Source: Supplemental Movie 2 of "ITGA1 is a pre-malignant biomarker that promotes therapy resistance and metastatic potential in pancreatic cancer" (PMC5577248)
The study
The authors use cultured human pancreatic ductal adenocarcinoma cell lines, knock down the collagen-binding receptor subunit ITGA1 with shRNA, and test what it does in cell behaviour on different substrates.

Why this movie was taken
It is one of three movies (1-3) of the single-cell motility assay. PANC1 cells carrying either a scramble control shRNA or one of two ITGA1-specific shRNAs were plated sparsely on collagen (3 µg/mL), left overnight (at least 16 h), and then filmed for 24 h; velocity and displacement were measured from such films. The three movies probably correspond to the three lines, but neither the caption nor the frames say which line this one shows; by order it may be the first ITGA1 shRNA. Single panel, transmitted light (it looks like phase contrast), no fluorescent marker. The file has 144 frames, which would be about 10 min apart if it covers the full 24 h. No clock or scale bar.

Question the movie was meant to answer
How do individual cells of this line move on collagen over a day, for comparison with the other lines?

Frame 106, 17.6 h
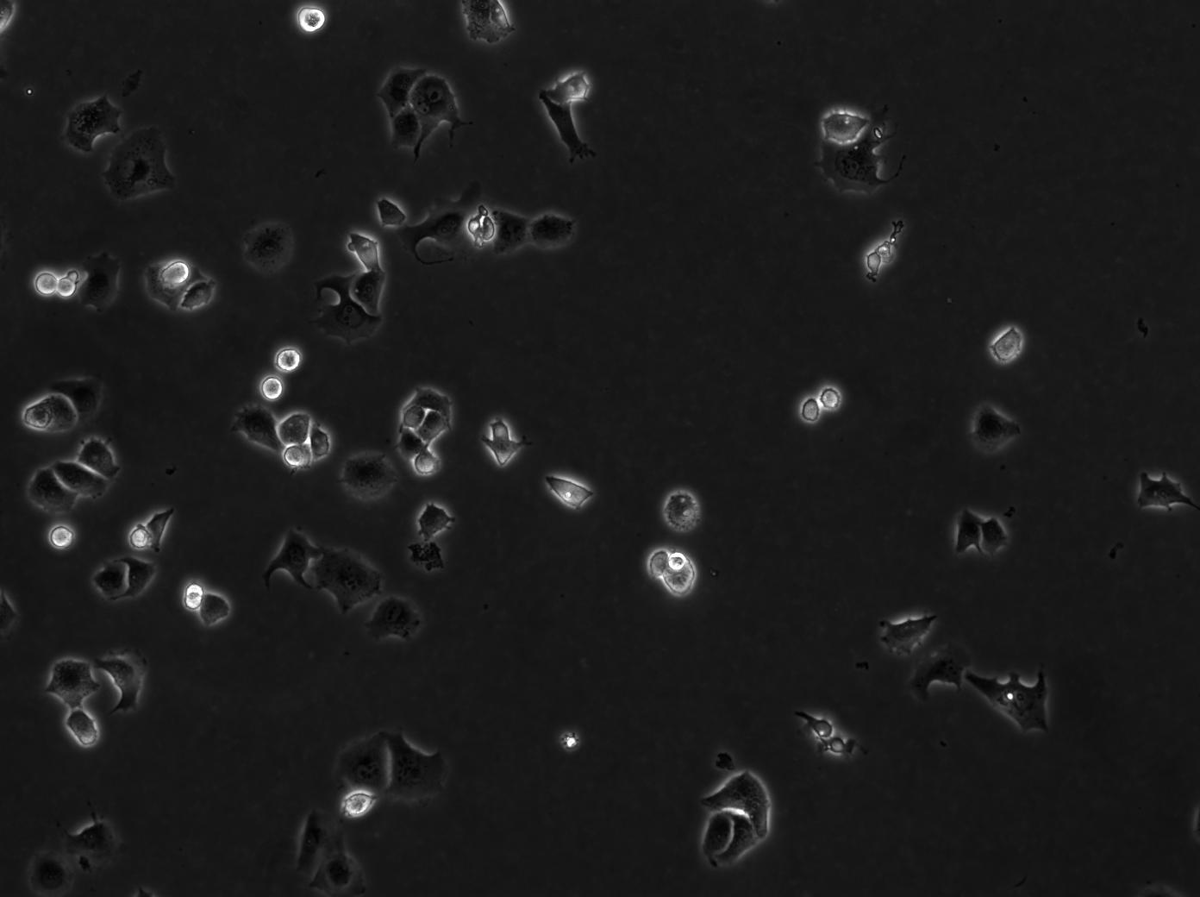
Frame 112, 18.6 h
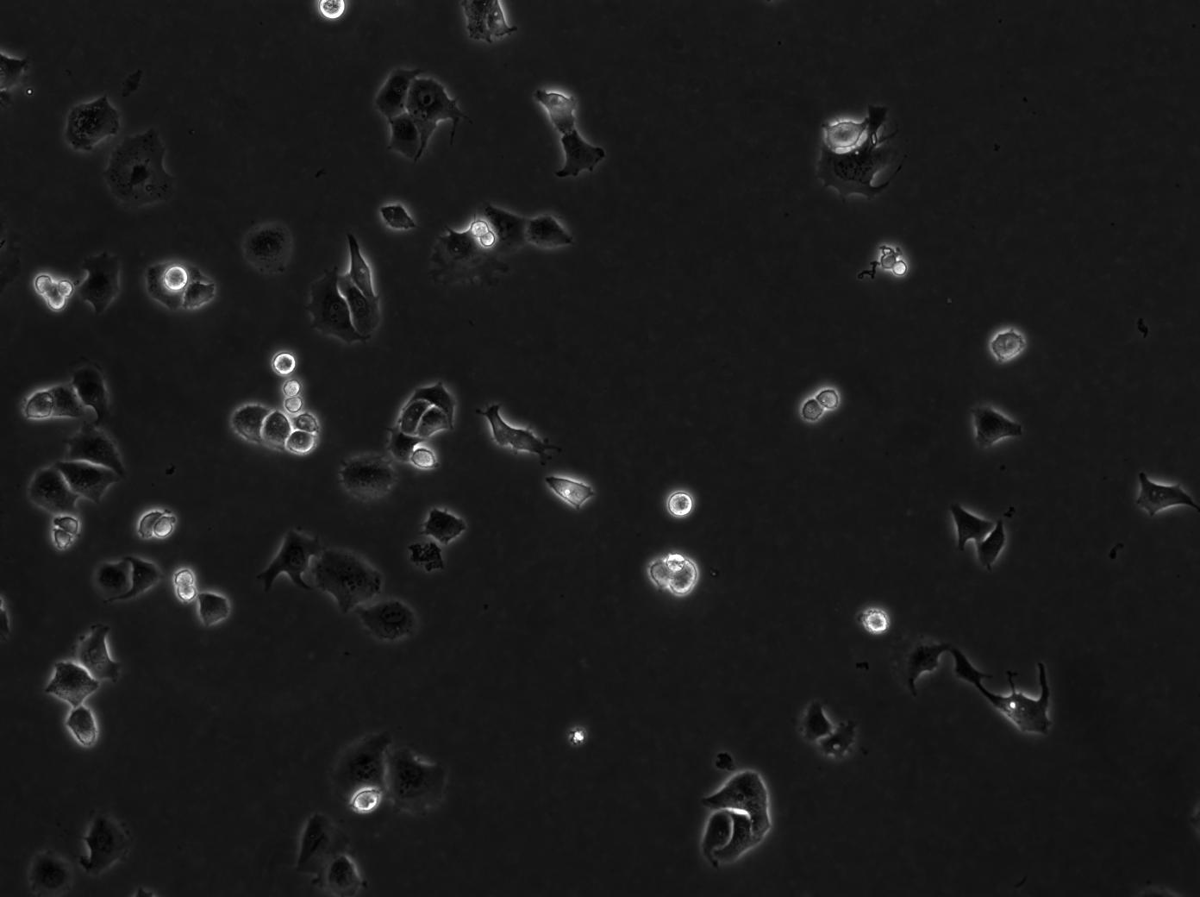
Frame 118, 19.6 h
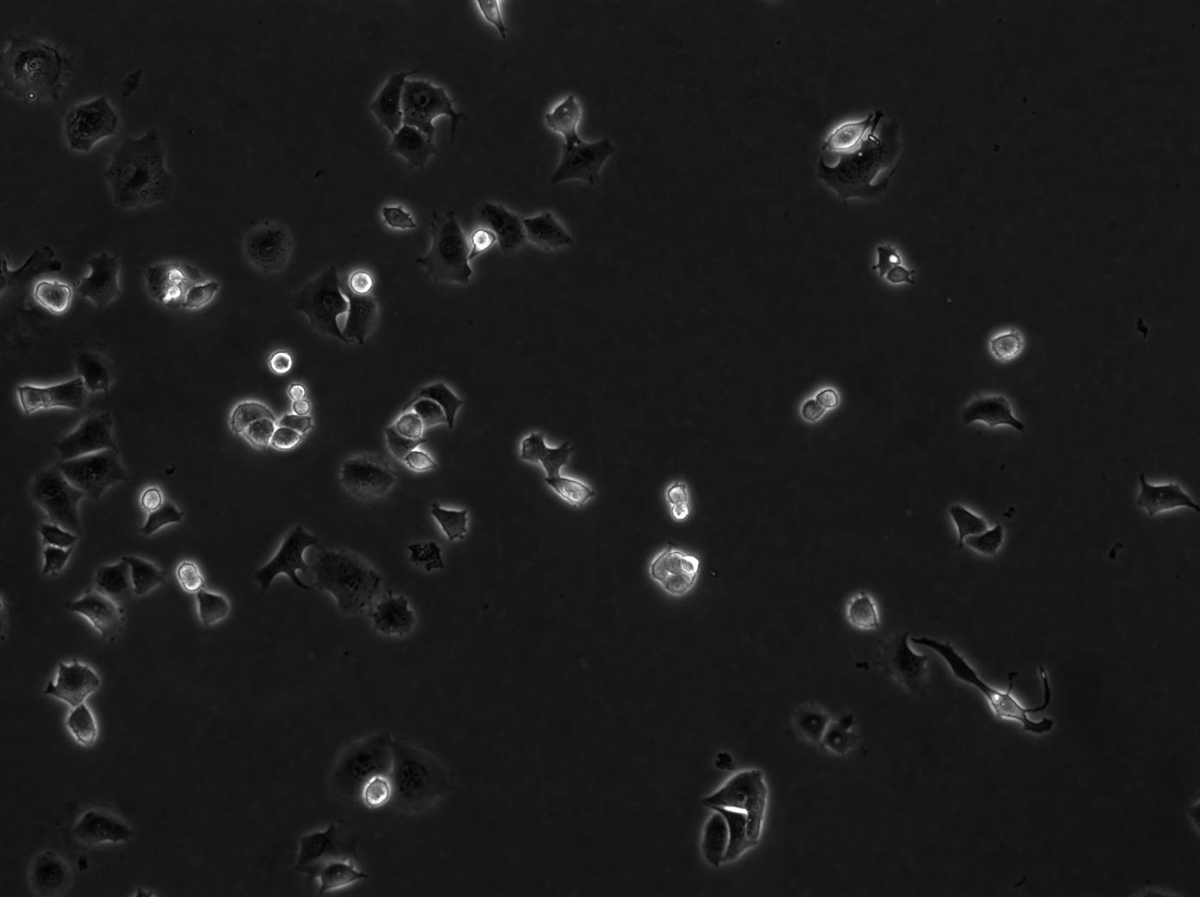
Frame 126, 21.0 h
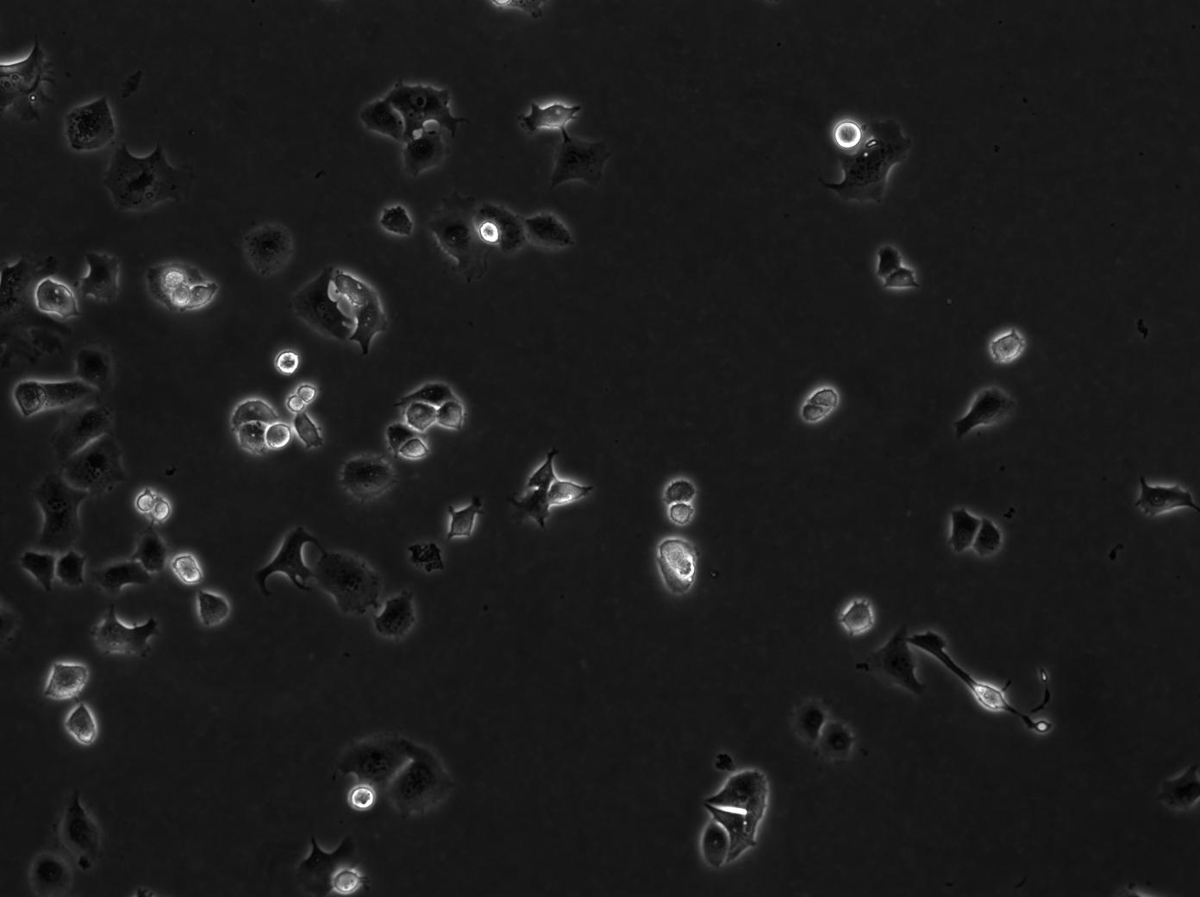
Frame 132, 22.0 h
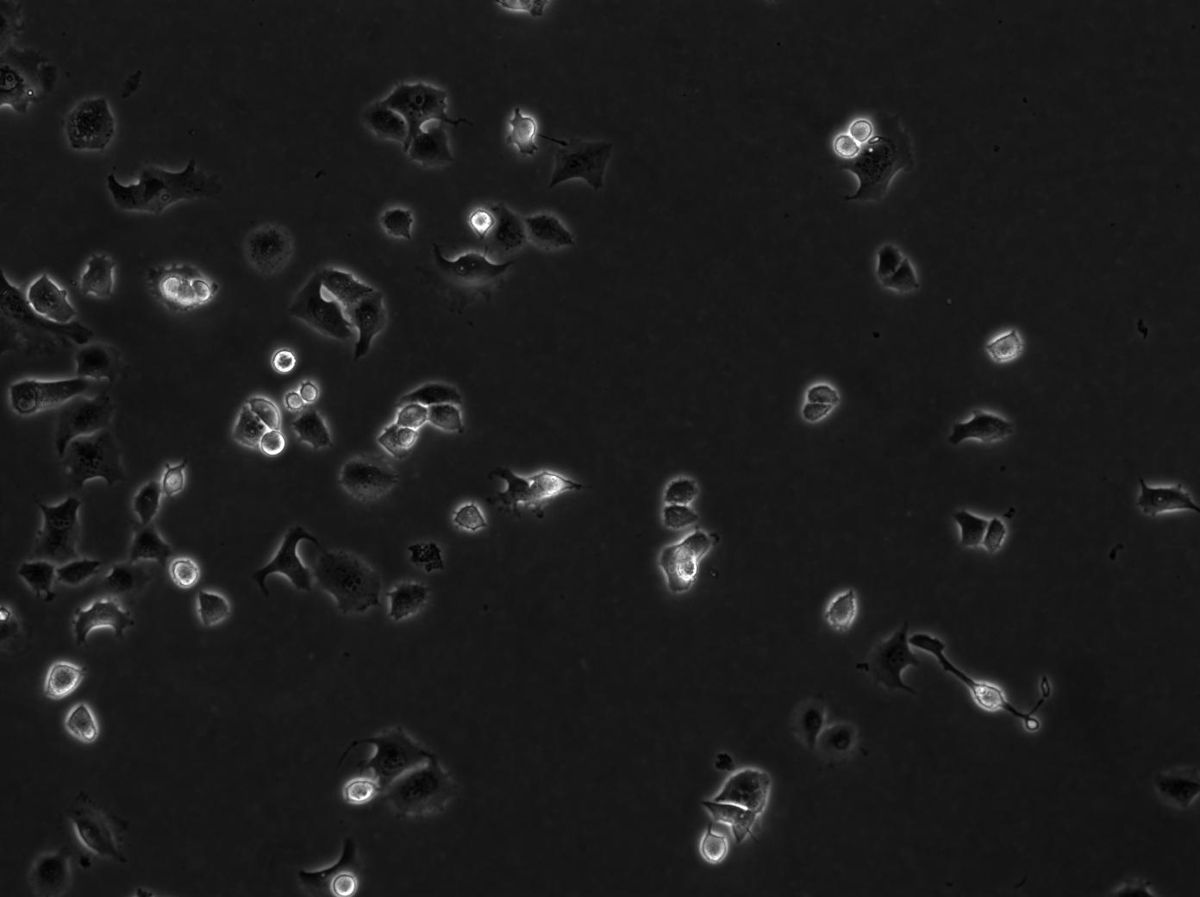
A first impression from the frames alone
One cell appears to cleave, re-merge, cleave again and re-merge. Seen: the cell is spherical from about 14.1 h, two-lobed at 17.0 h, one body at 17.5 h, two-lobed again at 18.0-18.6 h and a single outline by 19.3-19.6 h. It stays rounded for hours and looks spread only near the end. Known: unstable furrows or uneven cortical tension at the poles can make a dividing cell oscillate in shape. Inference: repeated furrow ingression and regression is more specific than a simple missed division, because it suggests the ring forms but cannot hold its position or be stabilised. Weak substrate anchorage is one possible cause. A bilobed single cell rolling in and out of view, or overlapping daughters, remains possible.

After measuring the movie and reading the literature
A tilted dividing pair, then late re-merging
One cultured pancreatic cancer cell divides once, its still-joined daughters probably tip up on end so that they briefly look like one cell, and they later take on a single outline, which is probably one failed division rather than repeated attempts.

Untested first: no height, nuclear or membrane signal exists, the line is not named, and this is one cell. What follows separates what is seen from what is inferred.

A rounded cell beside a dark partner was said to cleave, re-merge, cleave and re-merge, suggesting a contractile ring that cannot hold. The outlines are as described, but the first re-merger is probably not one.

The cell is round from frame 86 to 100, narrow at 101 and two-lobed at 102, one lobe brighter and partly over the other. It is compact at 105, two-lobed again at 106-107 and a flat doublet by 108. A cell in Movie 3 that did re-merge after furrowing gives a positive control: its area returned to about 1.03 of its mother's. At frame 105 our cell has 0.79-0.89. It also has a notch on both sides, 0.78 and 0.75 px, where the round mother and the re-merged control have at most 0.35 px on the second side. This favours a joined pair standing nearly on end. Against it: width is reduced to the same degree in the control's first merged frame; frame 101 has the same small area with no notch; and the notch is below one pixel. I put tilt at about 80%.

The late merger is better supported but not proven. The waist fills over frames 114-121 and one outline spreads. A seam score is low in 27 of 28 frames from 117, with a run of 19, while a known daughter pair is low in 5 of 53, longest run 3, and a single cell in 108 of 115. Against it, that pair reaches equally low values briefly, and the score is weak for rounded pairs. Late regression, probably to a binucleate cell, is about 65%.

No repeated cycle was seen in 2 of 2 other movies. Two isolated cells in Movie 3 merged once; Movie 1 showed no clear case. Crowding prevents rates.

The paper uses the films for motility only (Fig. 2D; Methods). Its example PANC1 histograms show a smaller polyploidy gate after knockdown, which does not favour ITGA1 loss causing failed division. The nearest paper opened, PMC4571092, already films furrowed fibroblasts fusing back on soft matrix; alpha5-depleted cancer cells do so too. Adhesion affects tilt, but in HeLa stronger adhesion tilts more, so no cause is claimed.

What is left is one more example of a known event, and a caution that a tilted division can imitate a repeated one.

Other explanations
1. True oscillating cleavage (the reader's account): one partial relaxation at frame 105 with the waist still present is not excluded; a complete re-merge is contradicted by reduced area and two-sided notches. About 8%, and n = 1 at best.
2. Late merge is two complete daughters with a hidden seam: a known pair takes one oval outline at frames 122-126 and scores 0.111. Against: its low-score run lasts 3 frames, the target's 19. About 30%.
3. One daughter lost or hidden: no debris seen. About 5%.
4. Blebbing shape oscillation: many sister divisions bleb, this one does not visibly. About 3%.
5. Jitter, focus or repeated frames: jitter is rigid and no frames repeat; defocus of an upper lobe is part of the tilt account.
6. ITGA1 loss as the cause: untestable here. The paper's own PANC1 example histograms show less, not more, DNA in the polyploidy gate after knockdown, which does not favour it, though many sub-2n cells complicate that.

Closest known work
Nearest: PMC4571092 (opened by keyword): human fibroblasts on soft substrate ingress a furrow, form a midbody, stay joined, then fuse back; beta1 integrin siRNA gave about 26% binucleate cells. Same: late merging after full ingression. Differs: fibronectin, normal fibroblasts, nuclei stained.
PMC3742740 (opened by keyword): alpha5-integrin-depleted NCI-H460 cancer cells on fibronectin furrow, and daughters fuse together in telophase. Differs: other integrin and matrix.
PMC6702736 (opened by keyword): joined detached daughters separate by cytofission on re-adhesion or regress to binucleate cells.
PMC4949487 (opened by keyword): adhesion affects spindle tilt in HeLa, but stronger adhesion gave more tilt (means 9.7 versus 5.5 degrees), against a simple weak-adhesion cause.
PMC4323648, PMC4786777: abstract openings only.
What is left as new: one unlabelled example in a PANC1 line on collagen, with a tilted start that imitates a repeat attempt. No new mechanism.

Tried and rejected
First ring segmentation locked onto the inner dark spot; discarded. Second outline leaked into the halo; discarded. Width as proof of two lobes: dropped, because the re-merged control has the same ratio. Higher thresholds for notches (0.76, 0.84) break the outline and were not used; a first run of that test crashed. In a check the rows for Movie 3 cell 1019,276 at frames 17-32 are mis-segmented and were not used. Three other bright cells were rejected as the target. Main-movie cells 361,281 and 482,222 looked merged after cleaving, but neighbours hide their fate. Between-movie failure rates: rejected for incomplete follow-up and unknown line identity.

